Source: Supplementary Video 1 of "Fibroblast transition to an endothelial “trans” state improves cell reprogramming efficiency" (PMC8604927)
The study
The authors treat adult rat cardiac fibroblasts with lentiviral vectors for ETV2 (an endothelial regulator, switched on transiently with doxycycline), for the cardiac factors Gata4, Mef2c and Tbx5 (GMT), or for both, and test how far the cells take on heart muscle properties.

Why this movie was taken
It is one of three videos, one per treatment, used to assess contractility. This one is the ETV2-only group. Treated fibroblasts were re-plated at 1:10 onto untreated neonatal rat cardiomyocytes; the paper reports assessment after about 6 weeks of co-culture. Green marks the vector-treated cells (the text calls the vectors GFP-labelled; the ETV2 vector is described as Venus-tagged); the neonatal cardiomyocytes carry no label. Single panel, epifluorescence, room temperature. The methods describe electrical field stimulation, but whether it was on here is not stated. No clock or scale bar is printed; frame interval unknown, and about half the frames are repeats.

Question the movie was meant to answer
Do the green ETV2-treated cells contract or not when cultured with neonatal cardiomyocytes?

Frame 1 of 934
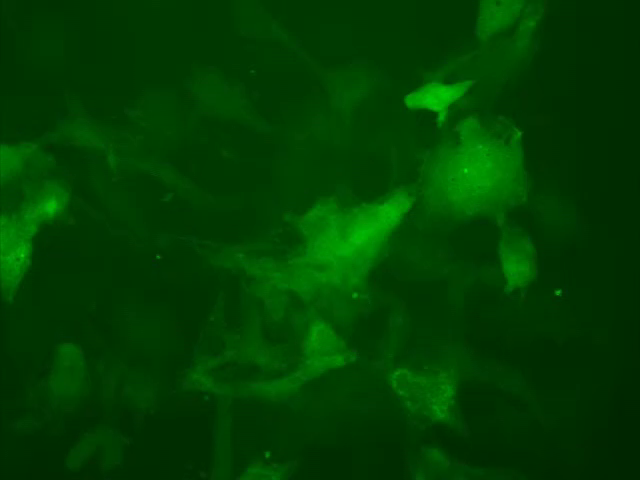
Fibroblasts that received the ETV2 vector are sharing a dish with beating heart muscle cells, and the question is whether they have gained a contraction of their own. Neonatal rat cardiomyocytes normally fire action potentials, let calcium in, release more from the sarcoplasmic reticulum and shorten their sarcomeres, with gap junctions spreading the beat. Cardiac fibroblasts lack sarcomeres; they pull slowly through actin stress fibres and adhere to matrix and neighbours. ETV2 drives endothelial genes, so alone it would not be expected to build a sarcomere, though a labelled cell could still be tugged passively by an unlabelled beating neighbour. Active contraction should shorten a cell along its own axis, whereas passive tugging should shift or stretch it from its attachments.

The labelled cells are attached and varied: broad sheets with ragged edges, a large flattened cell, small spindle or tapering cells, and thin processes reaching toward neighbours. This looks more fibroblast-like than like aligned, rod-shaped muscle, and no striations show, although a reporter filling the cytoplasm need not reveal them. Brightness differs widely, probably from uneven vector dose and cell thickness. One cell has granular signal, perhaps vesicles or stress. The cardiomyocytes presumably occupy the dark spaces, unseen. A single frame cannot show beating, so this is the resting reference.

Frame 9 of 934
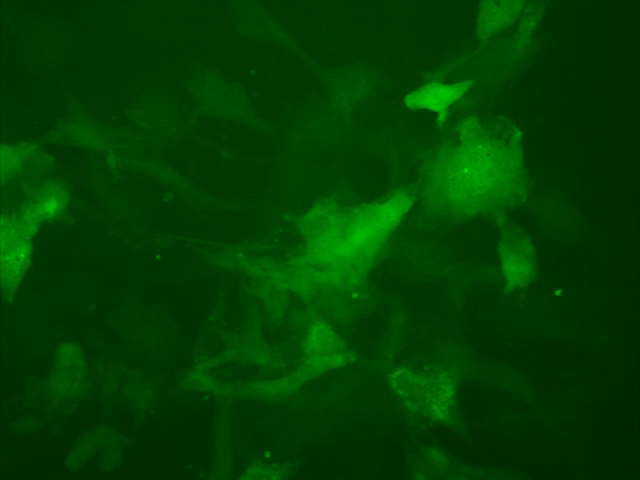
The labelled cells are holding still: none visibly shortens, shifts or is stretched over this interval. The bright tapering cell keeps its length and the angle of its short side process. The large flattened cell keeps its outline and the spacing of its internal spots, and the small spindle cell below it keeps its narrow contact with it. This is what attached fibroblasts would do under steady actomyosin tension, balanced by their adhesions. The faint cells look crisper only because the video encoding settles, so this is no rise in reporter.

The stillness also shows no tug from unlabelled cardiomyocytes, so either none beat in this interval or their force did not reach these cells. Only a few distinct images are covered and the frame interval is unknown, so this could simply be the pause between beats. It fits the expectation that ETV2 alone does not build a contractile apparatus, but does not yet test it.

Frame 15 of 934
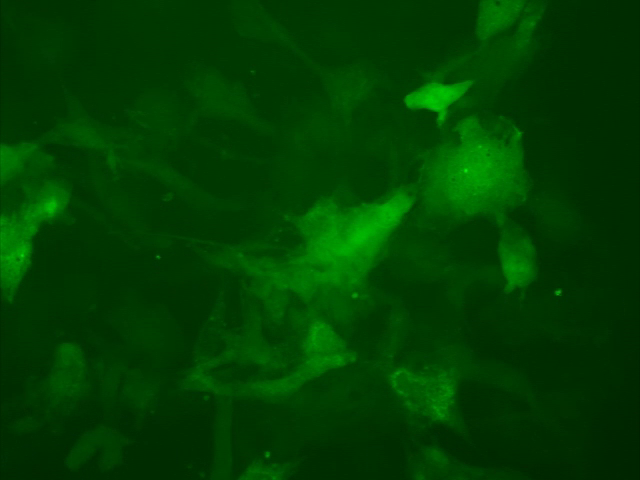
The labelled cells remain mechanically quiet, with no visible shortening, tugging or recoil. The thin process running from the large central sheet toward the cells at the edge of the field is a useful strain gauge, because a pull at either end should bend or shift it, yet it keeps its line. The neighbouring bright cells and the faint elongated cells also hold their positions, and the slight changes in their texture are no larger than the flicker between neighbouring frames.

This weakens, but does not exclude, both active contraction of the ETV2-treated cells and passive movement by beating cardiomyocytes. The attached cells are probably under steady actomyosin tension, which can keep a process taut without any beat. The stretch is still only a few distinct images and the cardiomyocytes are unlabelled, so a pause between beats, or quiescence at room temperature, remains possible.

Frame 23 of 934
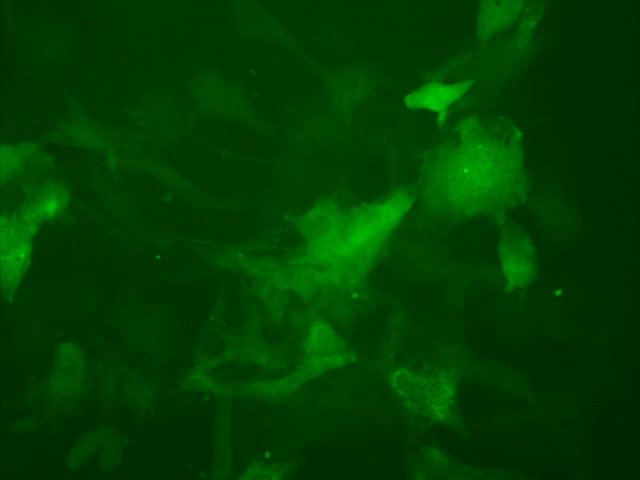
The ETV2-treated cells stay mechanically quiet, with no shortening, tugging or recoil that stands out from frame-to-frame flicker. The branched cell below the large central sheet is informative here because its arms enclose open gaps. Contraction of an arm, or a pull from an unlabelled neighbour beneath it, should narrow or skew those gaps, yet they keep their shape. The granular cell nearby also keeps its pattern of bright structures, so its interior is not visibly being compressed or sheared.

This extends the earlier observation to a different cell shape, and probably reflects adhesions holding a steady actomyosin load. It adds little power to the contraction test, since the interval contains few distinct images and shows no cardiomyocyte beat. Without a visible beat, stillness cannot separate a lack of contractile machinery in the treated cells from a lack of any electrical or mechanical trigger.

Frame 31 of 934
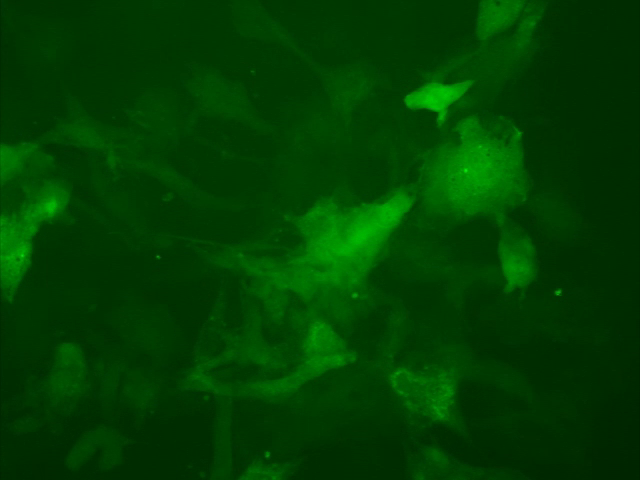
The ETV2-treated cells again show no contraction or passive tugging. The bright cell cluster at the edge of the field keeps its tapered tip in place, and a small dark spot inside it, possibly a vacuole, stays the same distance from the bright spot beside it. The thin process across the gap and the branched cell's outer arm also hold their positions, so cells on both sides of this gap are neither drawn together nor pulled apart. Small changes in the faint cells' texture do not exceed frame-to-frame flicker.

The stillness now covers cells well separated across the field, which makes a local pull from an unlabelled cardiomyocyte less likely during this interval. Steady actomyosin tension held by adhesions remains the probable state. The limit is unchanged: without a visible cardiomyocyte beat or known pacing, these few distinct images cannot show whether the treated cells would respond to a trigger.

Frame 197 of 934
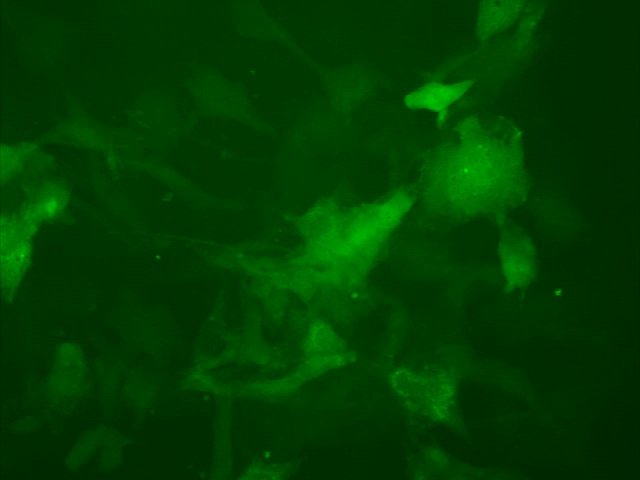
The ETV2-treated cells remain mechanically quiet over a much longer stretch, with no shortening or tugging visible within it and no lasting change in shape. The flattened cell and the tapered end of the large central sheet make a sensitive pair, because contraction of either should change the narrow gap between them, yet it stays the same width. The bright spot in the flattened cell and the spindle cell's contact with its lower edge also hold their positions, so neither cell is visibly compressed or pulled.

This makes a simple pause between beats less likely than before, although the unknown frame interval prevents a firm conclusion and a rhythmic tug too small to stand out from flicker remains possible. The cells also keep their attachments without retracting or rounding up, which fits adhesions balancing steady actomyosin tension. The evidence leans further against beating in these cells, but without a visible cardiomyocyte beat it still cannot show how they would answer a trigger.

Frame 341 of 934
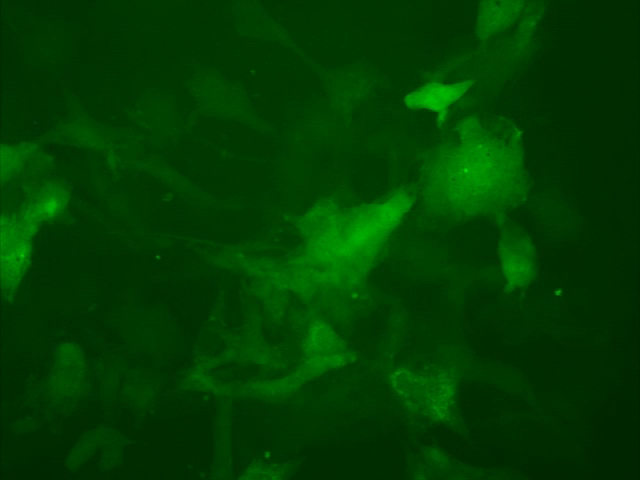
The large flattened cell is probably beginning to remodel a small part of its edge, while no labelled cell contracts or is tugged. Where its thin margin meets the open space beside the neck to the spindle cell, a short stretch of rim is becoming slightly brighter than the cytoplasm just inside it. The cell could be folding this thin edge into a ruffle, or drawing it in and thickening it by actomyosin tension; either would put more reporter-filled cytoplasm in one place. The change is faint and gradual, does not reverse, and leaves the interior bright spot, the margin's small openings and the neck to the spindle cell in place, so it is not a beat.

In other work, fibroblast edges protrude and retract continually, and the Rho GTPases that drive them fluctuate on a subminute scale [PMC4766498]. A living, working edge would therefore be expected here even at room temperature. It shows that stillness of the cell bodies is not simply a lack of life or of actin turnover, and it fits ETV2-treated cells keeping a fibroblast-like mechanical behaviour, while the unlabelled cardiomyocytes' activity remains unverified.

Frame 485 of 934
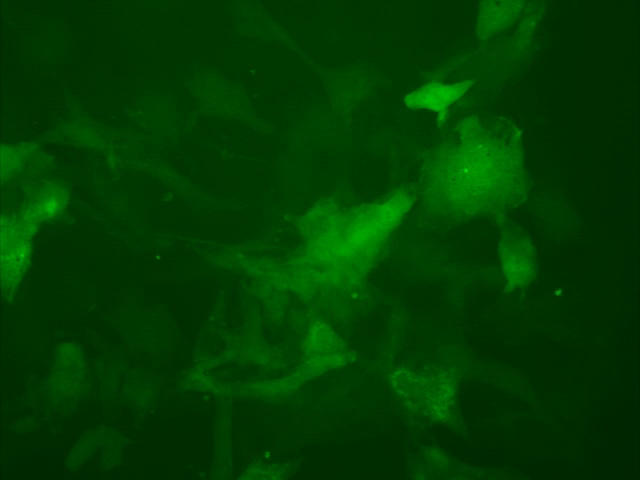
The large flattened cell is now clearly reshaping its edge, though no labelled cell shortens or is tugged, about halfway through the recording. The stretch of rim beside the neck to the spindle cell has brightened into a short, thin ridge, even as the cytoplasm just inside it dims, so reporter-filled cytoplasm is gathering there as a fold or a drawn-in, thickened edge. At the perforated margin the small point projecting from the bright corner is also fading and retracting. Both changes run one way, over many frames, and occupy a small part of the perimeter, which is how actin and adhesion turnover works in a fibroblast and unlike a twitch. The central sheet, its tapered tip, the bright tapering cell and the flattened cell's interior spot keep their positions.

Stillness of the cell bodies does not mean the cells are electrically isolated. In other co-cultures, fibroblasts can couple to cardiomyocytes through connexin 43 gap junctions [PMC10920281], yet without sarcomeres they would not twitch. The Venus/GFP label reports neither voltage nor calcium, so such coupling would be invisible here. The longer record adds support for ETV2 alone not producing beating cells, but with no sign of a cardiomyocyte beat, a missing trigger remains possible.

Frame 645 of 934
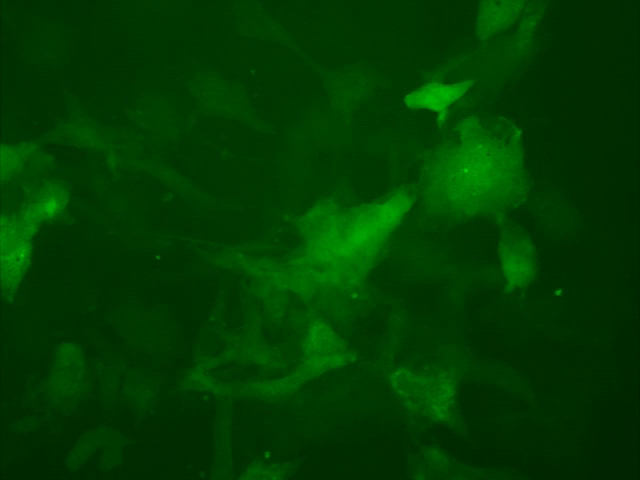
The flattened cell's edge ridge has become sharper and longer, while the bodies of all the ETV2-treated cells remain mechanically quiet, with no shortening and relaxation. The ridge beside the spindle cell's neck now stands out as a straight line, and the point at the bright corner of the perforated margin has shortened further, so this cell is probably still drawing in or folding small parts of its periphery. Its neighbours are not pulled along: the branched cell's notch keeps its angle, the gap to the central sheet's tapered tip neither opens nor closes visibly, and the spindle cell keeps its short lower projections. Local tension at this edge is therefore small, or is held by adhesions close by. All labelled cells, bright and faint alike, have dimmed slightly and smoothly, which fits bleaching and need not mean falling reporter expression.

Since ETV2 was switched on only transiently, the label shows which cells received the vector, not whether ETV2 is active now. Any lasting effect would have to persist in the cells' gene expression, and this movie shows no beating phenotype from it. The evidence against contraction strengthens modestly, but still without a visible cardiomyocyte beat as a positive control.

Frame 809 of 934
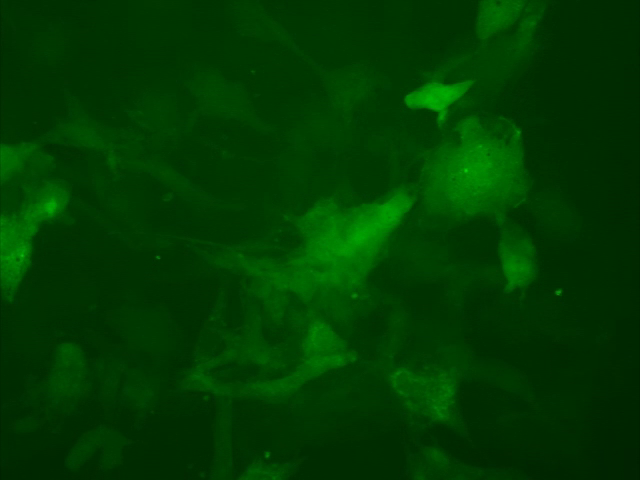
The ETV2-treated cells still do not beat, and only the flattened cell's edge continues to change. A muscle cell keeps nearly constant volume as it shortens, so it should also thicken; in epifluorescence that would brighten it or shift its focus along with its edges. The central sheet's thick ridge shows no such pulse, its tapered tip keeps its distance from the flattened cell, and the small bright spot in the flattened cell stays sharp and in place, arguing against visible deformation of that cell's body.

At its periphery, the same cell keeps remodelling slowly: the rim ridge beside the spindle cell's neck is at its clearest, and the corner of the perforated margin has drawn in a little more as its projecting point shortens. The interior spot's stability means the whole cell is not shifting or losing focus, so these are local changes, probably from turnover of actin and adhesions at the edge. The rest of the adhesions are probably still holding a steady actomyosin load. This adds modest support for ETV2 alone not giving these fibroblasts a visible beat, but with no sign of cardiomyocyte beating and pacing unknown, it does not show whether they received a trigger.

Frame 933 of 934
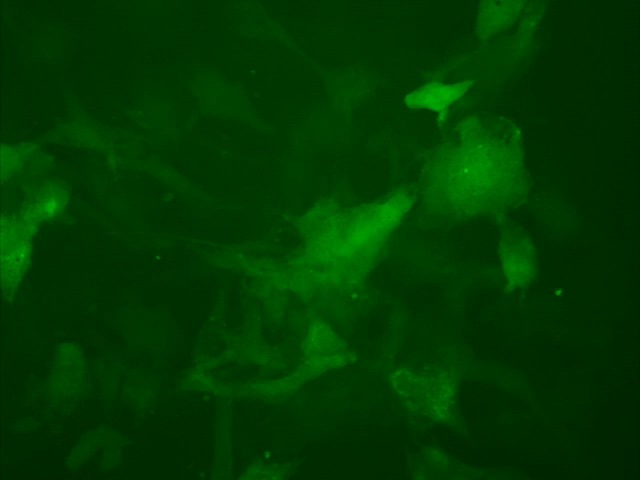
The ETV2-treated cells end the recording attached and without a beat, and only the flattened cell's edge has visibly reshaped. Its perforated margin has lost the small point at the bright corner, which is now compact and set slightly inward, by roughly a hundredth of the cell's width over the movie. The ridge on the rim beside the spindle cell's neck persists but is fading, as a ruffle or thickened edge would when it settles. The cell's interior bright spot, the central sheet, the spindle cell and the branched cell hold their places, and the remaining shimmer in faint texture carries no rhythm.

For the movie's question, these cells show no visible contraction here; what movement there is looks like slow, one-way edge remodelling of a fibroblast-like cell. The likely reason is that ETV2 alone does not switch on enough of the sarcomere and calcium-handling genes that a cardiac programme needs. That cause is inferred: the label reports neither sarcomeres nor calcium. Because no unlabelled cardiomyocyte visibly tugs a labelled cell, and pacing is not stated, a missing trigger is not excluded.

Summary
In this co-culture, unlabelled neonatal cardiomyocytes should beat by calcium-triggered sarcomere shortening, while cardiac fibroblasts pull slowly through actin stress fibres anchored at adhesions. A labelled cell could therefore move by contracting itself or by being tugged by a beating neighbour. Neither was visible from frame 1 to frame 933; real times are unknown because no clock is printed.

The ETV2-treated cells stayed spread, tapered or branched, with no twitch and no rounding up. The central sheet, branched cell, spindle cell and granular cell kept their shapes, probably with steady actomyosin tension balanced by adhesions. The large flattened cell was the visible exception: from about frame 250 part of its rim beside the spindle cell brightened into a thin ridge, clearest near frame 800, and a small point at the corner of its perforated margin gradually drew in. This is slow, one-way edge remodelling, not a beat. All labelled cells lost roughly 10 to 20% of their signal smoothly, which probably reflects bleaching rather than loss of expression.

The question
The labelled ETV2-treated cells do not visibly contract in this field. No cell carries a rhythmic displacement anywhere in the recording, and a beat moving a whole cell by a tenth of a pixel would have been detected in the well-labelled cells. In the same study's ETV2 plus GMT movie, labelled cells beat regularly, about 29 times in 698 frames, with shifts of up to about 4 pixels. If the two movies share a frame interval, which is likely but not stated, this one would have held nearly 40 such beats, so a pause between beats is an unlikely explanation.

It only partly answers whether ETV2-treated cells can contract. No labelled cell is tugged, so cardiomyocyte beating is not verified in this dish; pacing is not stated, and room temperature may slow or stop beating. One field cannot represent the whole treatment. A missing contractile programme is the probable cause but is inferred; the GMT-only movie shows no rhythmic motion either, so lacking the GMT factors is not by itself a sufficient explanation.

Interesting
The flattened cell reshapes its edge while its interior and neighbours stay still. Fibroblast edges normally protrude and retract, with Rho GTPases fluctuating on a subminute scale [PMC4766498], so this probably shows living actin turnover and suggests that the recording lasts at least tens of seconds. I am sure of the change but not whether the ridge is a ruffle, a fold or a retracting edge. A live actin label with a membrane dye, and a known frame interval, would tell.

One cell below and beside the branched cell carries granular reporter signal, while most neighbours look smoother. It could be concentrating the protein in vesicles or aggregates through autophagy or stress. The pattern is clear, its meaning uncertain; granular cells also appear in the other two treatments' movies, so it is not specific to ETV2. LC3 and LAMP1 staining with a viability dye would test it.

No labelled cell was passively moved, despite co-culture with cardiomyocytes. The neighbours may be quiescent, lost, or mechanically uncoupled; I am fairly sure of the stillness, not its cause. Phase-contrast imaging at 37 °C with pacing and calcium dye, then cardiac troponin, N-cadherin and connexin 43 staining, would separate these explanations.

